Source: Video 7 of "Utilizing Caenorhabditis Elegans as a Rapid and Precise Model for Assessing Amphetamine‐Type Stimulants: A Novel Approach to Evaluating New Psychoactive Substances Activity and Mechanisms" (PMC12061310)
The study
The authors expose Caenorhabditis elegans to amphetamine-type stimulants and related compounds, and film or score how the animals move in liquid and on agar, in wild type and in mutants of neurotransmitter pathways.

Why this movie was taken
It belongs to the set filmed on agar rather than in liquid. Day-1 adult worms were transferred to an NGM agar plate containing the drug, recorded continuously for 10 min, and shown at 30x speed. The supplement's legend gives the drug as 10 mM methamphetamine (METH); the main text cites the agar videos in a different order, which would make this one amphetamine (AMPH) or MDA, so the drug is unsure. The strain is not stated, probably wild-type N2. It is a single view of a round dish or well, with no fluorescent marker, labels, printed clock or scale bar. The first frame seems to precede the transfer of the worms.

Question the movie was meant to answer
How do the posture and movement of worms on agar containing the drug look over the recording, and do they change?

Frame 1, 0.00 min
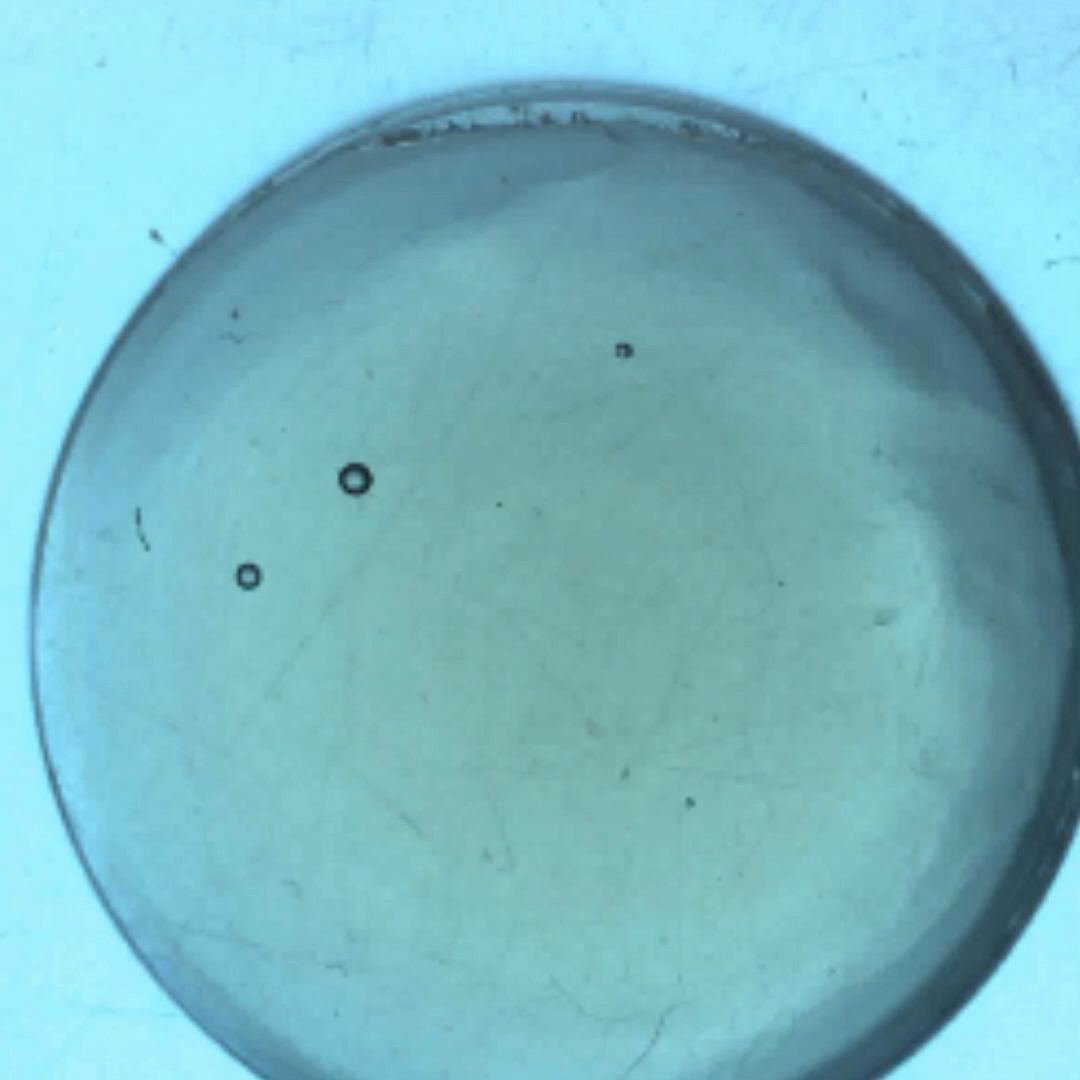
The system is the locomotor machinery of adult *C. elegans*, challenged with an amphetamine-type drug, although no worm can yet be identified on the agar. A crawling worm bends its roughly 1 mm body dorsoventrally: cholinergic motor neurons contract body-wall muscle on one side while GABAergic neurons relax the opposite side, and the wave travels along the body, pushing against the agar to produce smooth sinusoidal tracks. Dopamine, serotonin, octopamine and tyramine set the speed, the depth of bending, turning and reversals. In other work, amphetamines release dopamine through the transporter DAT-1 and act on further amine targets, and excess dopamine can slow or paralyse worms. The drug must enter through the cuticle or by swallowing, so any effect should build up over minutes.

The experiment asks whether posture and crawling change under this exposure. For now the dish holds only the drugged substrate: the small rings look like bubbles in the agar, and the fine lines and specks, including a short curved one near the edge, are probably scratches or debris, since none has a clear adult body. This empty surface is a useful reference, because marks already present now should not later be mistaken for motionless animals or tracks.

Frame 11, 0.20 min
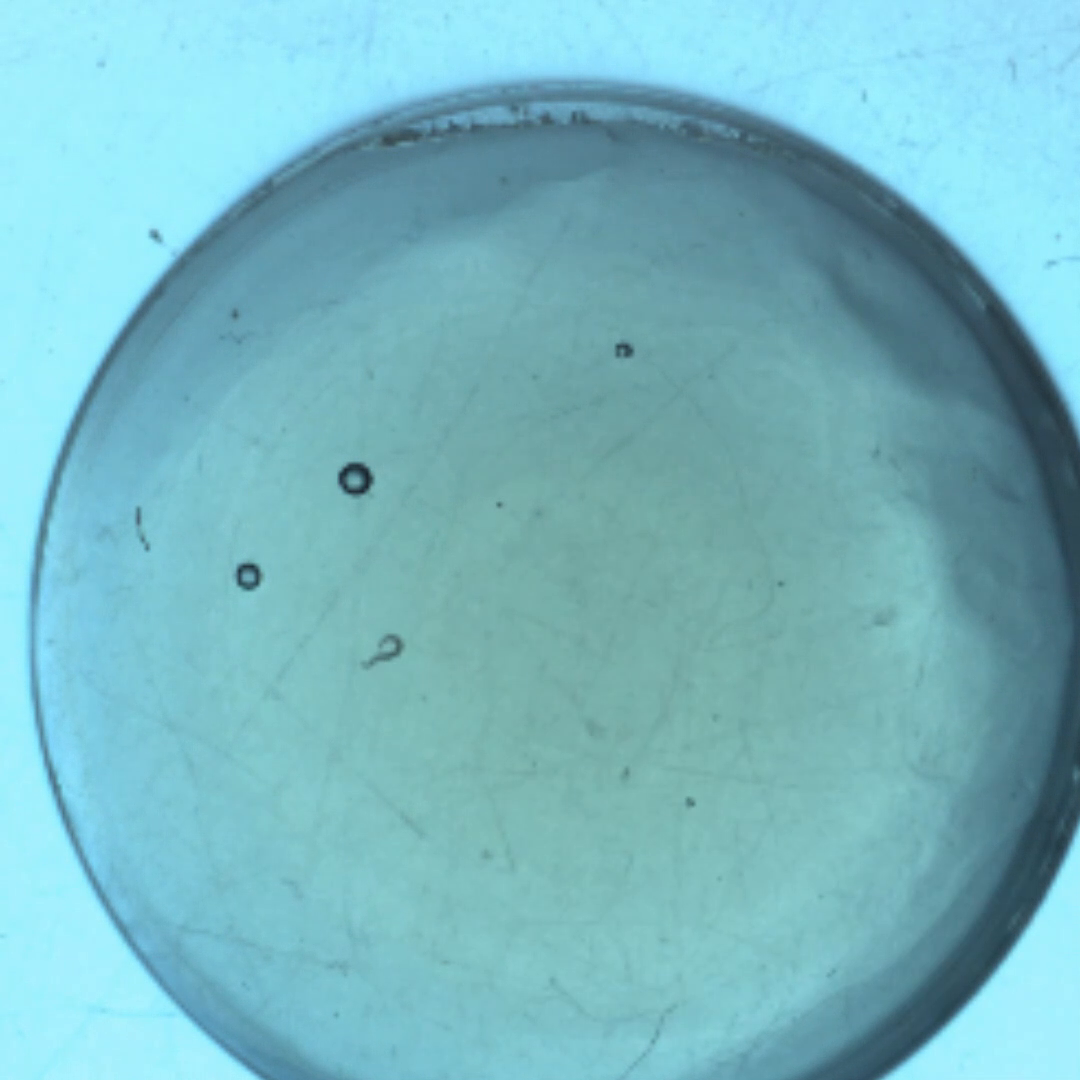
The worm's motor system now meets the drugged agar: a wire pick sets down a small clump at about 0.16 min, and within seconds it opens from a compact dark body into a hooked loop with a trailing end. A change this quick after the pick lifts away suggests living muscle unbending, though release of fluid or bacteria carried over on the pick could help. The outline could be one adult bent deeply on itself or several worms still stuck together; it is too small here to separate them.

This curl is better read as a handling posture than a drug effect. Contact was only seconds ago, and drug has had little time to cross the cuticle or be swallowed. In other work, harsh touch excites mechanosensory neurons that drive command interneurons such as AVA and PVC, producing reversals, sharp turns or forward escape. It has not yet crawled away, so this early posture is the baseline for later change.

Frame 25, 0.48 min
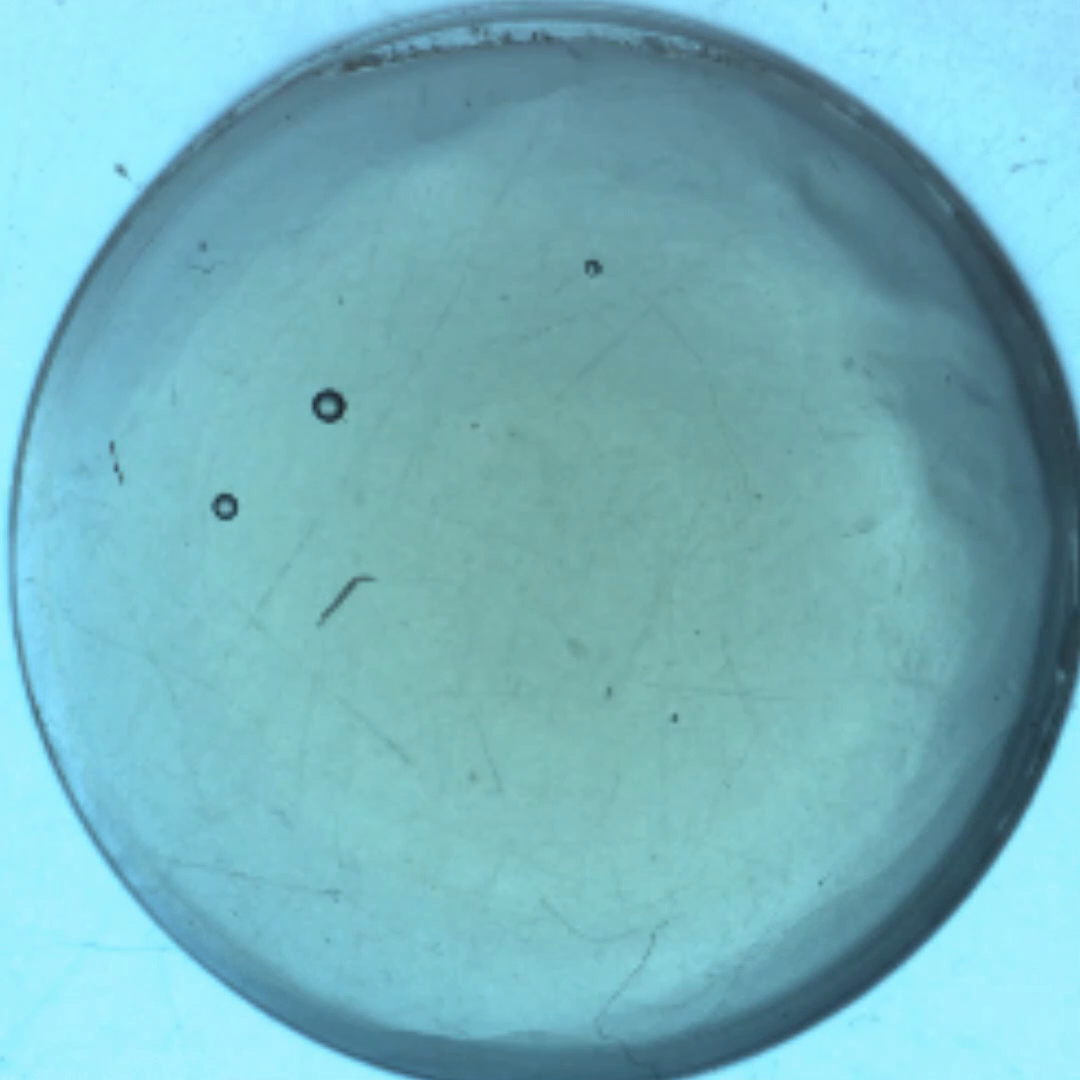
The worm has recovered from its handling curl and is bending actively, but it is barely travelling. Between 0.20 and 0.24 min the loop opens into one slender, S-shaped body, which settles the earlier doubt: this is a single adult, not a clump. Its bends then change from sample to sample, so motor neurons and body-wall muscle are still alternating; by 0.48 min most of the body is nearly straight and one end is sharply bent. Head and tail cannot be told apart, so neither crawling direction nor head turning can be assigned.

Relative to the agar bubbles, the body moves less than about half its length in 17 s, mostly toward the end that trailed at transfer (the jump at 0.48 min is the plate shifting). Healthy adults off food commonly cover several body lengths in that time. Lingering handling stress, poor traction in carried-over fluid or back-and-forth crawling could each explain the shortfall, and an early drug effect is possible but unproven without an untreated worm.

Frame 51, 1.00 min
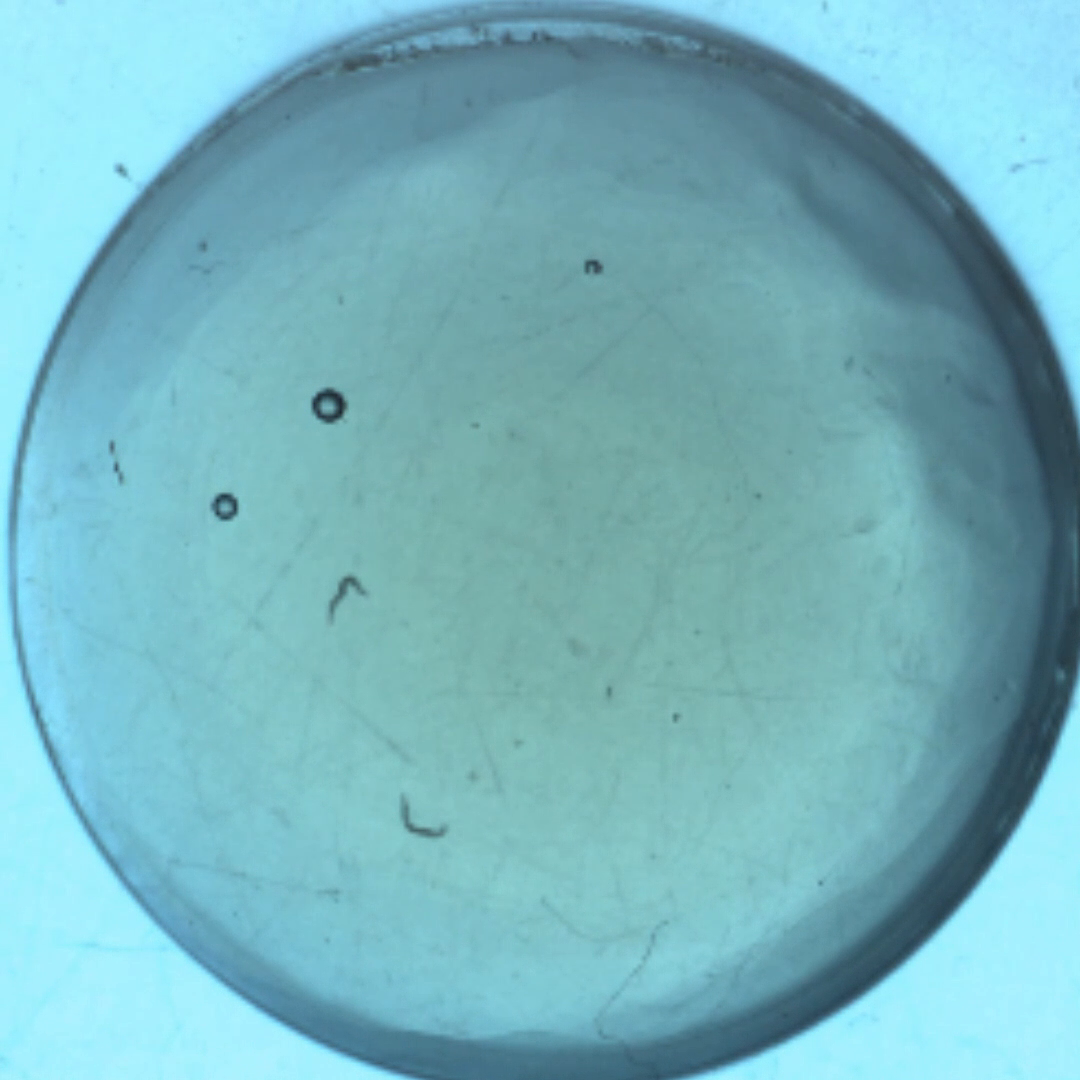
The two worms now differ in how well they turn bending into travel. The pick sets a second adult down at about 0.50 min; it lies almost straight at 0.52, curls into a C by 0.56 and bends both ways in an S by 0.60, then moves about one body length in roughly 11 s. Its motor circuit can thus propagate bends, and the agar gives enough grip to crawl. It then slows to about half a body length in the next 16 s, still changing shape but ending in an L with one deep bend.

The first worm, about 20 s longer on the plate, makes almost no net progress. Its hooked end folds deeper by 0.66 min, and the body then keeps this bent posture with only small changes. Its bends probably fail to travel as a full wave. In other work, dopamine acting through DOP-3 lowers motor neuron output and slows worms. Both worms losing travel soon after transfer fits early drug action, but handling and individual variation remain possible.

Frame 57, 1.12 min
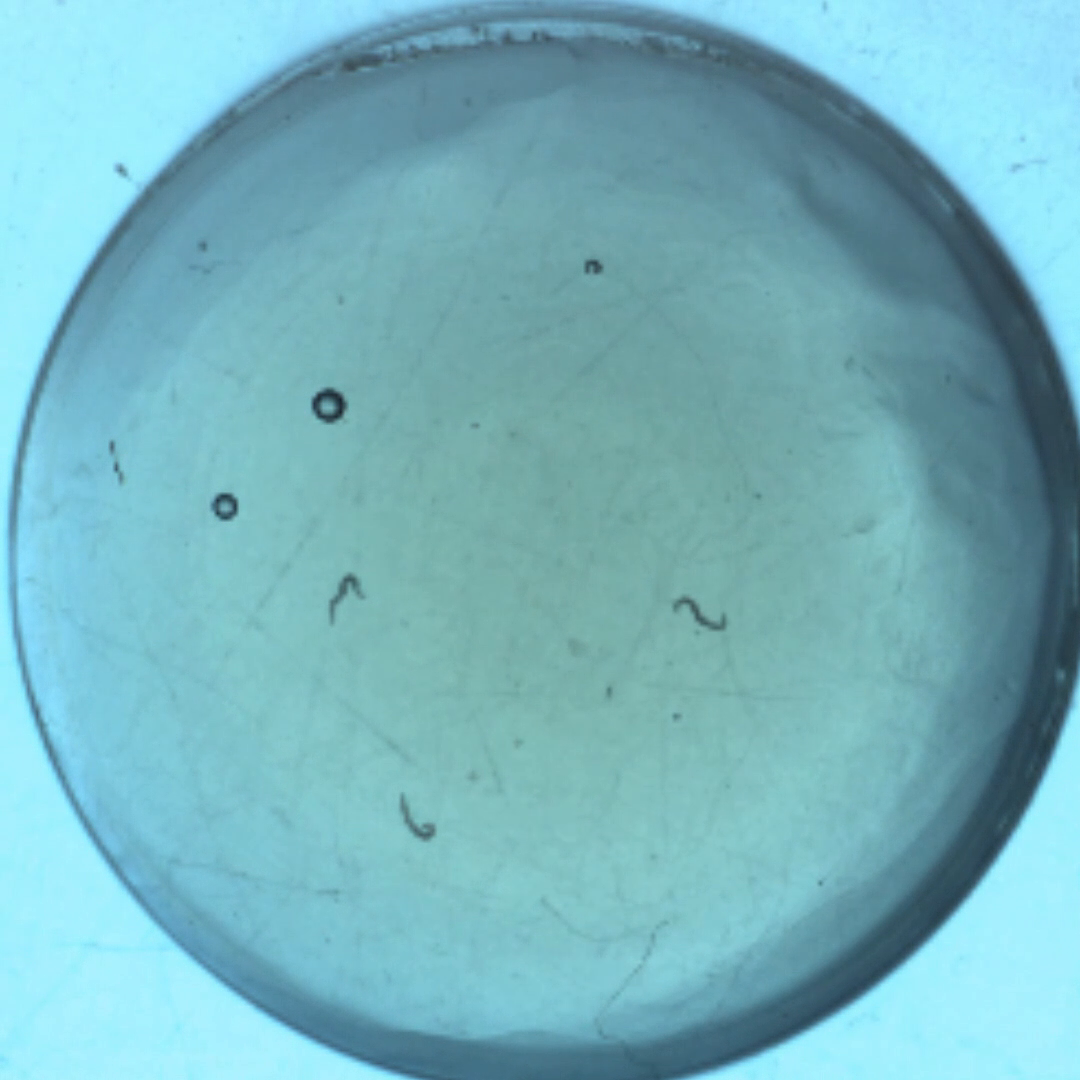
A third adult now joins the assay, and its motor circuit is working within seconds of transfer. The pick sets it down at about 1.06 min; by 1.08 min it lies as a shallow hook, and by 1.12 min the other end has bent the opposite way, giving an S with alternating bends. Body-wall muscle on both sides can therefore still contract in turn, although the worm has hardly moved from where it was placed.

The staggered transfers offer a rough comparison. The second worm keeps one end almost in place while its L tightens into a J, the other end curling back on itself mostly by 1.04 min. This strong local bend could be a turn or a head swing, but it produces little travel. The first worm, nearly a minute on the plate, only slightly rounds its hook. Less reshaping with longer exposure fits increasing drug action, but three animals, watched for seven seconds, cannot exclude individual or handling differences.

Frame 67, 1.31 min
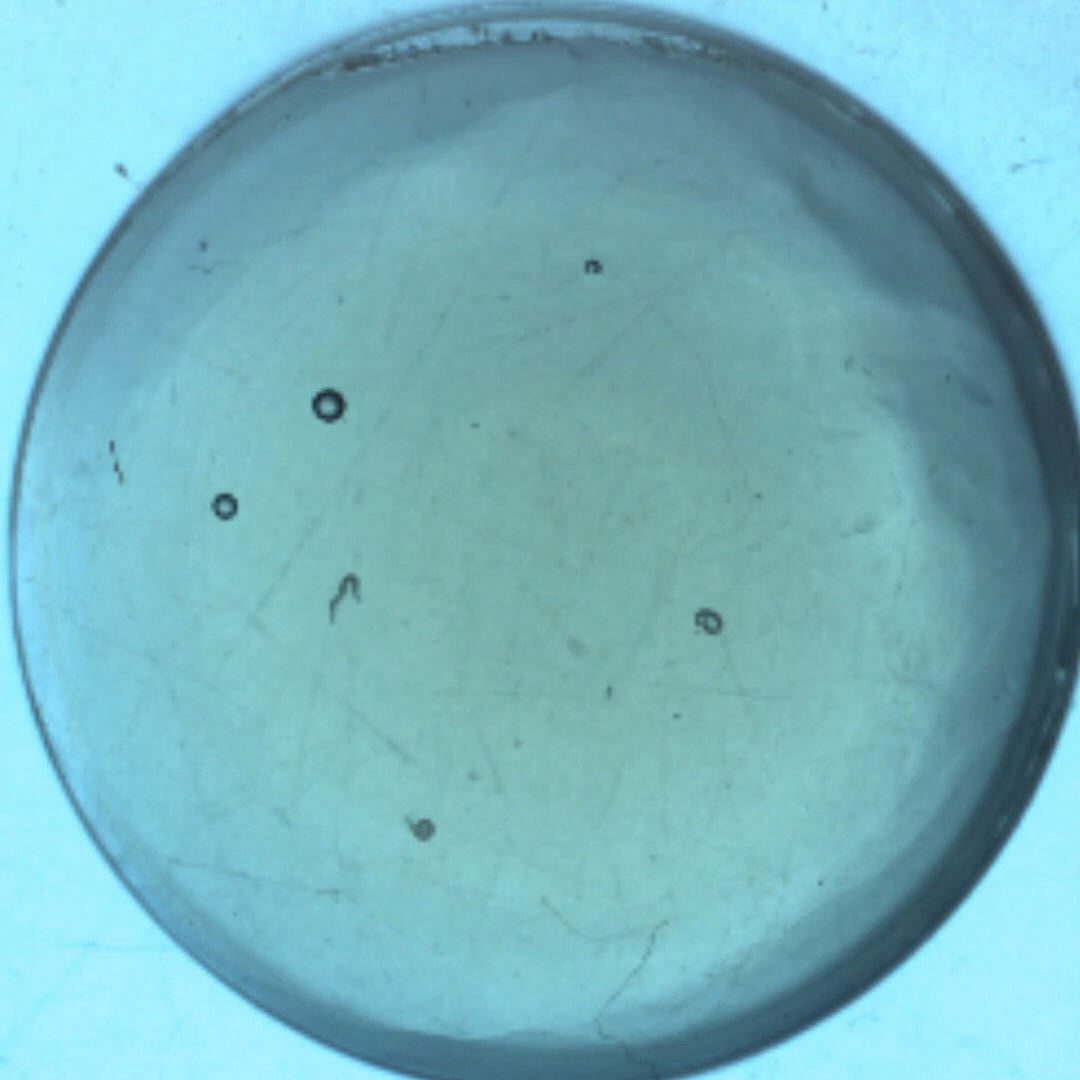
Two worms have now lost the balance between opposing muscles and wound into coils. The second worm's J tightens until, by 1.25 min, nearly all of its body is a compact spiral with one short end projecting, and it holds this for the remaining 4 s. The bend I had suggested might be a turn or head swing was thus the start of this coil. The third worm still alternates bends until about 1.22 min, then closes into a C and a tight loop by 1.31 min. Its muscles probably now contract mainly along one side.

A normal omega turn also curls the body but usually reopens within seconds, so the third worm could still be turning; the second's slow, held winding fits that less well. In other work, tyramine deepens ventral bends through SER-2, which reduces GABA release onto ventral muscle (PMC3614513). Amines released by the drug could act this way, though the bend's side is unseen. The tyramine-gated channel LGC-55 fits less well, since it relaxes the neck and blocks forward drive.

The first worm stays hooked and uncoiled despite its longest exposure, while the third coils about 15 s after transfer, so posture does not simply follow exposure time.

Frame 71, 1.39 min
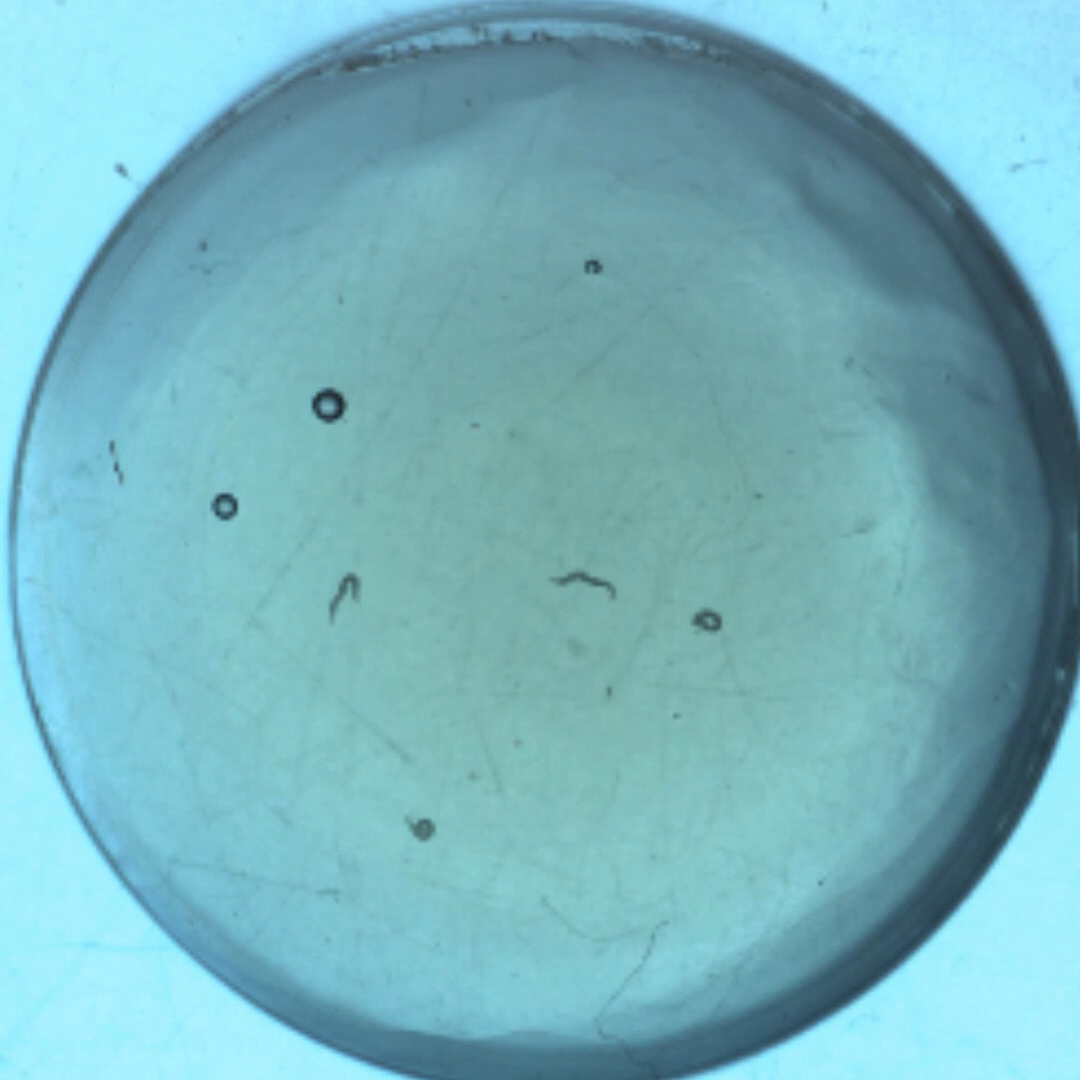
A fourth adult reaches the agar with its motor circuit still alternating contractions along the body. The pick sets it down at about 1.35 min, and by 1.37 min it lies extended with shallow bends; about a second later its mid-body has arched toward the opposite side. Body-wall muscles on the two sides are thus still taking turns, although too little time has passed to judge travel. Its open posture shows that transfer need not leave a worm tightly curled, making it a useful baseline for any later coiling.

The third worm remains looped, now roughly 10 s after it began closing, which makes a brief omega turn less likely. Its ends still shift: they overlap, close into a ring, then one projects again. The muscles are therefore active, but this small movement never unwinds the body, perhaps because contraction stays biased to one side. The second worm holds its coil and the first its hook with little visible change, so neither regains travel.

